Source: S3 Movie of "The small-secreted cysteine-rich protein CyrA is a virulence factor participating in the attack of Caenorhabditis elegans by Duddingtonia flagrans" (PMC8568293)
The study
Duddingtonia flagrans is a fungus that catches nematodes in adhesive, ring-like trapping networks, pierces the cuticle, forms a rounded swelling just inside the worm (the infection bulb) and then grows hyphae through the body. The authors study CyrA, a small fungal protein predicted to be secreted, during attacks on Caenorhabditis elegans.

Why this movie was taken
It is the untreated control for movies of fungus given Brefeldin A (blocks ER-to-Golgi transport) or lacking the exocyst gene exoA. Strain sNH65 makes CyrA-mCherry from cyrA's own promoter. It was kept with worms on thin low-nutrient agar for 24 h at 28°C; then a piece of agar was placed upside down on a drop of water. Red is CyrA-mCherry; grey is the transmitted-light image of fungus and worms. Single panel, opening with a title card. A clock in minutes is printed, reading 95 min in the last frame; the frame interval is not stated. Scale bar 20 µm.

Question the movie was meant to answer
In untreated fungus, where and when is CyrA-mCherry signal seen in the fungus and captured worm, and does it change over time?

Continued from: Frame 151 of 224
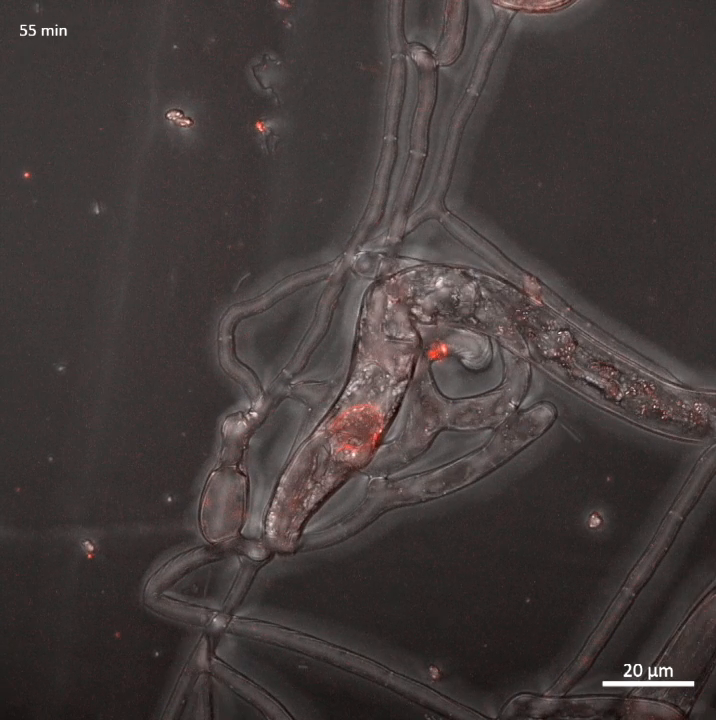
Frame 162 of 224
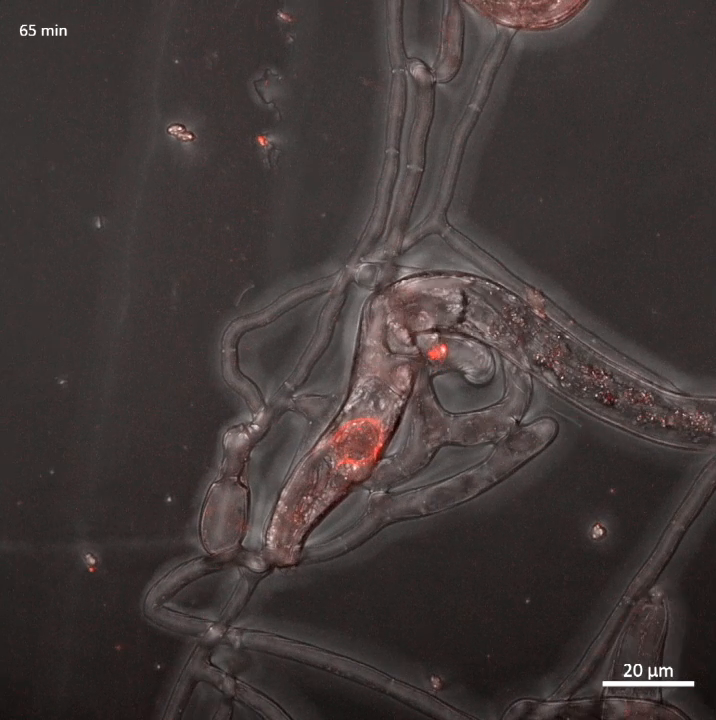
The infection bulb keeps gaining CyrA-mCherry while protein probably spreads through the captive. From 55 to 65 min its rim sharpens into a nearly closed shell, weakest on the side away from the trap, around a body still about 11 µm across. The interior brightens as well, only less, so the shell reflects continued delivery to the surface rather than the interior emptying outward.

The glow in the head, on both sides of the bulb, climbs steadily, and now the trunk just past the bend starts to rise too, about 10 min after the head. Spread outward from the bulb would produce this order; a wave of autofluorescence from dying tissue, starting at the damaged head, could mimic it. The trap cells stay dim, so the brightening is confined to the bulb and the worm.

The captive's posture has barely changed since 45 min, strengthening the case for lost motor control. Its gut granules and the coarse tissue in the bend still rearrange. No hypha is visible leaving the bulb. The compact patch shifts about 2 µm relative to the trap by 65 min, so it is not anchored there.

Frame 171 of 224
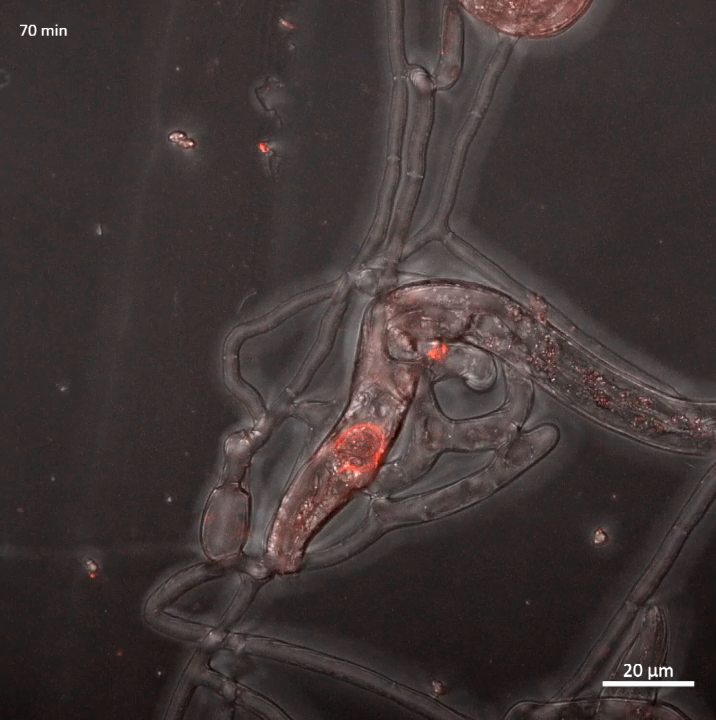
The infection bulb and the captive's tissues both gain CyrA-mCherry signal between 65 and 70 min. The shell still encloses a body about 11 µm across, brightest on the trap-facing side and toward the head tip, and both rim and mottled interior are a little brighter, so the bulb is still being supplied and intracellular compartments may still hold protein.

The even glow in the head rises again, and the trunk just past the bend brightens most clearly so far, although it remains weaker than the head. Individual puncta vary from scan to scan, but this diffuse rise continues, which supports progressive spread of released CyrA; autofluorescence of dying tissue could add to it. A pocket beside the bulb, toward the far flank and head tip, stays darker than its surroundings. It could be an organ that excludes the protein or the start of a trophic hypha, and its outline is too indistinct to choose.

The captive's outline barely moves relative to the trap, fitting continued loss of motor control. Inside, the tissue at the bend refolds and the gut granules gather into a narrower band, probably through breakdown or residual gut contraction. The trap cells remain dim.

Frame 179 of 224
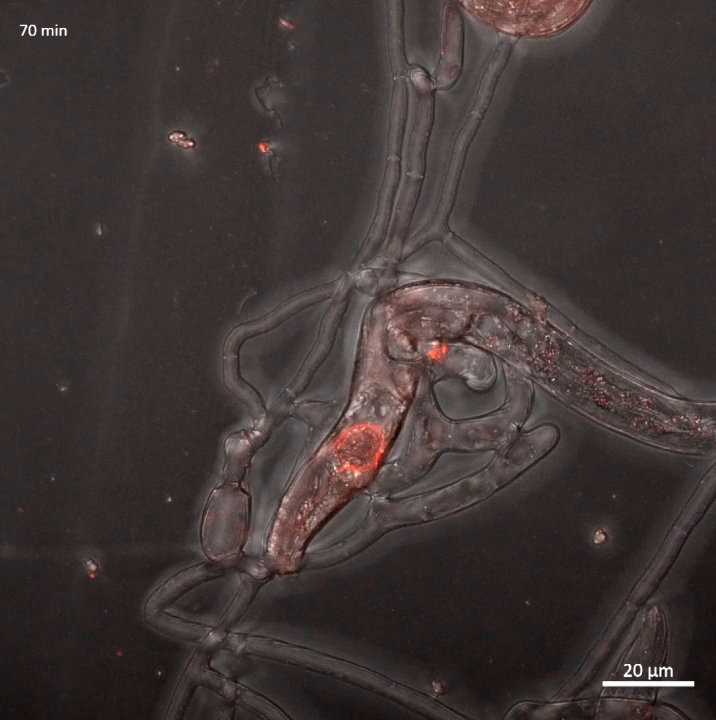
The fungus and captive have not advanced: the clock stays at 70 min and the bulb's CyrA-mCherry rim, its mottled interior and the worm's gut granules are unchanged, so this is one scan held on screen. The steady signal is not evidence that secretion has stopped, nor does the worm's stillness add to the case for lost motor control.

The held scan offers a useful comparison. Away from the trap, a broad, rounded, granular body lies partly in view over a hypha; it is probably a bend of another worm. It glows fairly evenly, at least as strongly as the captive's head. It may be an earlier victim filled with CyrA-mCherry or dying tissue that autofluoresces, and its history is unknown. The level of glow in the captive's head therefore cannot by itself identify released CyrA; the informative feature is that it has risen from a low start while trap cells have stayed dim. The much stronger, sharply bounded rim of the bulb remains the clearest local enrichment.

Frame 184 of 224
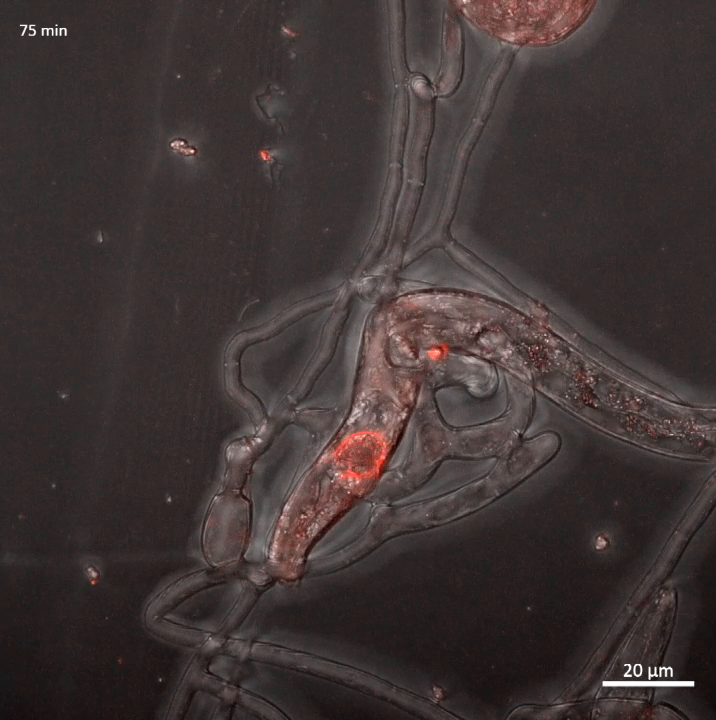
The infection bulb carries more CyrA-mCherry again, and the captive's tissues keep brightening with it. Between 70 and 75 min the rim becomes brighter and thicker, most clearly toward the head tip, and the interior gains a little, while the body's size hardly changes. Continued delivery to the bulb explains this best: the trap cells do not brighten and the coiled neighbour hardly does, so a focal or brightness change is not the main cause.

A short, faint streak now continues from the rim along the flank away from the trap, bordering a darker pocket about 5 µm wide beside the bulb. Released CyrA-mCherry squeezed between that pocket and the body wall would look like this. The pocket could be a host organ or the start of a hypha that carries little CyrA, but no clear hyphal outline supports the latter. The even glow in the head also rises, extending the trend seen since about 50 min.

The captive holds its posture, consistent with lost motor control, while its gut granules spread back into a broader band, so the earlier gathering was not progressive collapse.

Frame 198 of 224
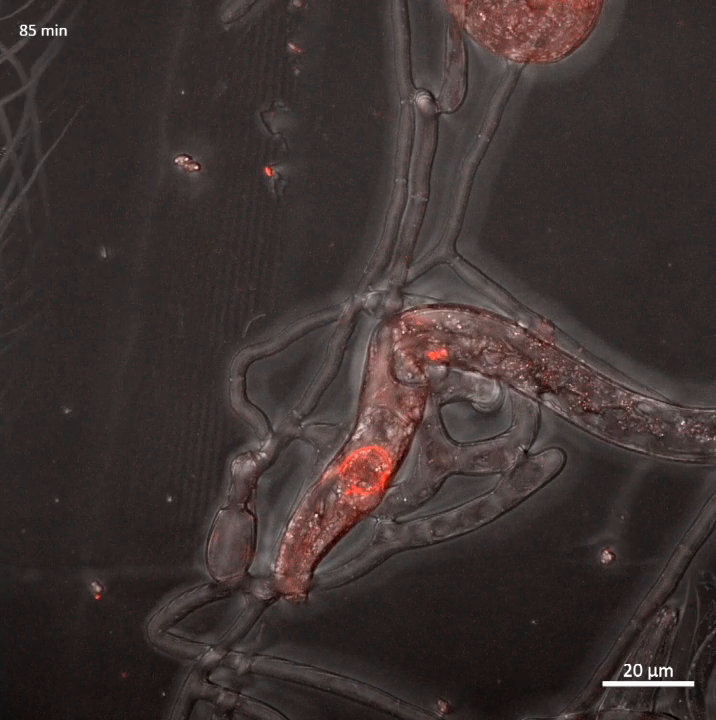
The infection bulb continues to gain CyrA-mCherry while the captive fills with diffuse signal. From 75 to 85 min rim and mottled interior both brighten modestly, and the bulb remains about 11 µm across, so supply continues without enlargement. The streak toward the far flank persists along the darker pocket without clearly lengthening, which gives little support to an elongating trophic hypha.

The glow now occupies the head on both sides of the bulb and continues more weakly into the trunk past the bend. It stops at the worm's outline, and the trap cells do not share the rise. The coiled neighbour, already bright, changes little. Released CyrA-mCherry spreading through the body is therefore the likelier reading, although red autofluorescence also increases when C. elegans dies (PMC3720247).

The worm holds its bent posture, but by 85 min its gut granules are more scattered and bright specks spread across the bend and head, probably because tissue continues to break down. The patch near the loop changes shape and shifts about 3 µm relative to the trap, now overlapping the worm's bend, so it may be loose material or lie inside the worm.

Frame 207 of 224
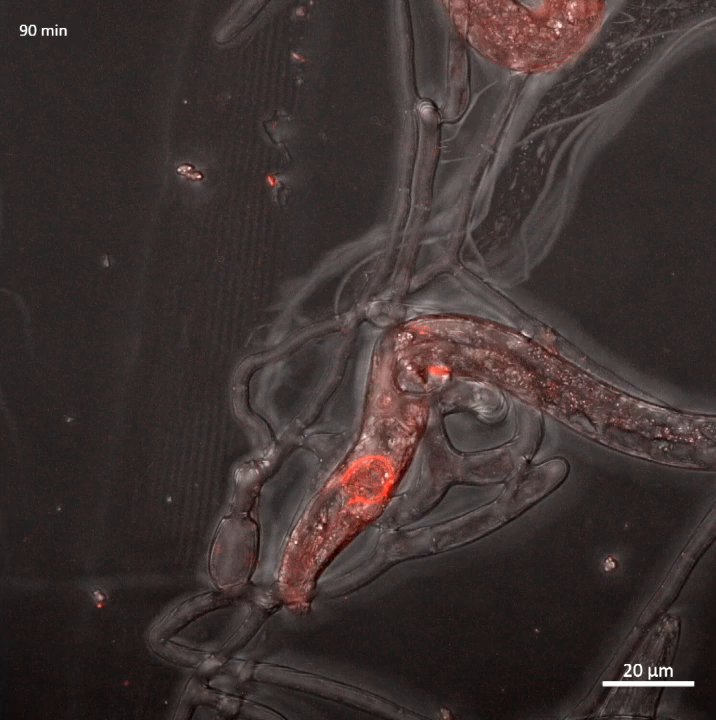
The infection bulb keeps its CyrA-mCherry shell between 85 and 90 min, a little brighter than before around a mottled interior, and still about 11 µm across. A slow rise fits continued delivery balanced partly by loss into the worm, though retention with small additions looks the same. The streak toward the far flank has not lengthened, and no hypha is clearly visible leaving the bulb.

The captive holds its posture while another worm thrashes past as scan streaks, strengthening the case for lost motor control. Inside the bend, coarse tissue refolds and gut granules redistribute, probably through continued breakdown. The diffuse glow is still strongest in the head around the bulb and weaker in the trunk, where it rises slightly more than at the head tip in this interval. That gradient fits CyrA-mCherry spreading from the bulb, but dying tissue could still contribute.

Drift of the field reveals a notch in the rounded neighbour, whose curved, granular body is about as wide as the captive, so it is indeed a coiled worm. The trap cells remain dim.

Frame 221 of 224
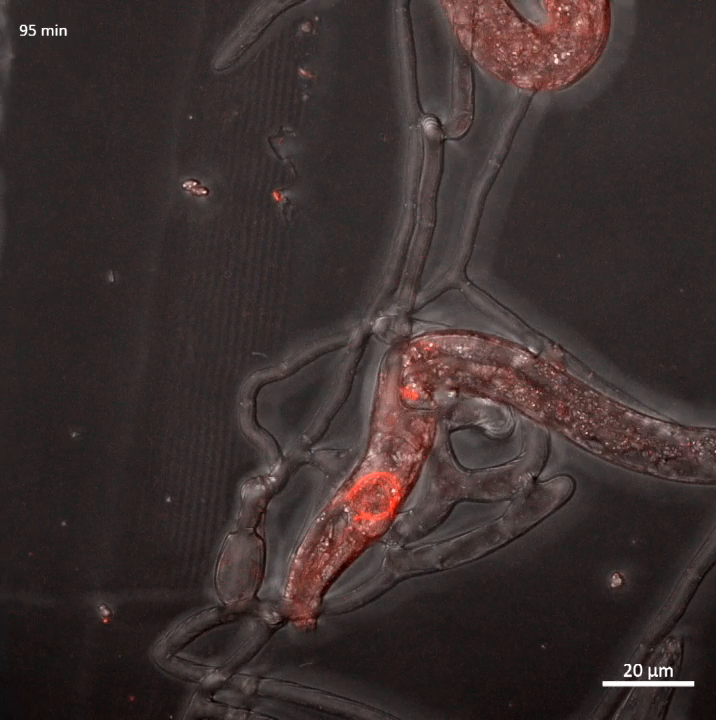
The infection bulb still holds its CyrA-mCherry shell at 95 min, with a bright rim around a mottled, dimmer interior and a diameter near 11 µm. The shell has been present since about 40 min and has strengthened about fourfold without the bulb growing, so the fungus has gone on supplying CyrA to the bulb after capture. No hypha is clearly visible leaving it, and the trap cells remain dim.

The captive keeps its bent posture, while refractile particles in the head and gut granules at the bend rearrange, consistent with continued tissue breakdown. The diffuse glow in the head is now about six times its 45-min height above background, and it falls off into the trunk. The coiled neighbour, whose U-shaped body is now clearer, reaches a similar level but was already bright when it came into view, so only the captive shows a large rise. Released CyrA is the likelier source, with autofluorescence of dying tissue not excluded.

The compact patch moves about 8 µm relative to both trap and worm, now lying in the inner bend. That rules out a fixed secretion site; it is probably loose material or shifting gut contents.

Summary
*Duddingtonia flagrans* restrains a worm in an adhesive loop, breaches its cuticle, swells into an infection bulb and uses the secretory pathway to export proteins at the interface. At 5 min the trap already held a live *C. elegans*, probably by the head, and the worm still swung its free body at 10–15 min and 35–40 min. A faint CyrA-mCherry glow in the gripped region at 25 min strengthened at 30–35 min and became a bounded, rim-bright compartment at 40 min, probably the bulb. Its rim and interior then both brightened to 95 min, the rim more in absolute terms, while the bulb stayed about 11 µm across. From 45–50 min a diffuse glow rose through the captive's head, and from 55–60 min through the trunk past the bend, probably CyrA-mCherry released from the bulb. From about 45 min the captive largely kept its posture, probably through lost motor control, while its gut and bend tissue rearranged. The penetration channel was not seen, and no hypha was clearly seen leaving the bulb.

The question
Largely answered. Before 20–25 min the fungus shows no clear CyrA-mCherry enrichment at the captive (frames 51–78). A faint rounded signal is present at 25 min (88), convincing at 35 min (107), and shows a rim by 40 min (116). Rim signal above background rises about fourfold from 40 to 95 min (116–221), with no sign that the interior empties. Signal in the worm also changes: the head tip rises about sixfold above background from 45 to 95 min (125–221) and the trunk follows about 10 min later, more weakly. Trap cells and hyphae stay dim, with faint specks. The spread fits release into the worm. Without an untagged strain, autofluorescence of dying tissue is not excluded, and the rim could lie inside or outside the fungal membrane.

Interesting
1. The bulb becomes rim-bright early and keeps brightening without growing. This suggests sustained delivery to its surface, not one load moving outward. In the authors' CyrA-GFP movie, bulbs also gain bright rims before signal extends along the worm. I am confident of the pattern, less so of the mechanism. A plasma-membrane marker, Z-stacks and FRAP would test it.

2. The captive brightens from the head into the trunk while trap cells stay dim, so CyrA probably spreads from the bulb. In the *exoA*-deletion movie, a penetrated worm shows no comparable even glow away from fungal structures within 60 min, which argues against damage alone, although its settings and duration differ. Red autofluorescence does rise when worms die (PMC3720247). Confidence is moderate. Untagged and secreted-mCherry strains with spectral imaging would decide.

3. The captive's movement declines around 45 min, as the bulb fills and just before the glow spreads. CyrA is reported to accelerate paralysis (PMC12377627), but trapped worms can also become quiescent through their own sleep neurons, shown with a related fungus (PMC12205622). Confidence is moderate for timing, low for cause. Faster imaging of many captures, with a *cyrA* deletion and quiescence-defective worms, would help.

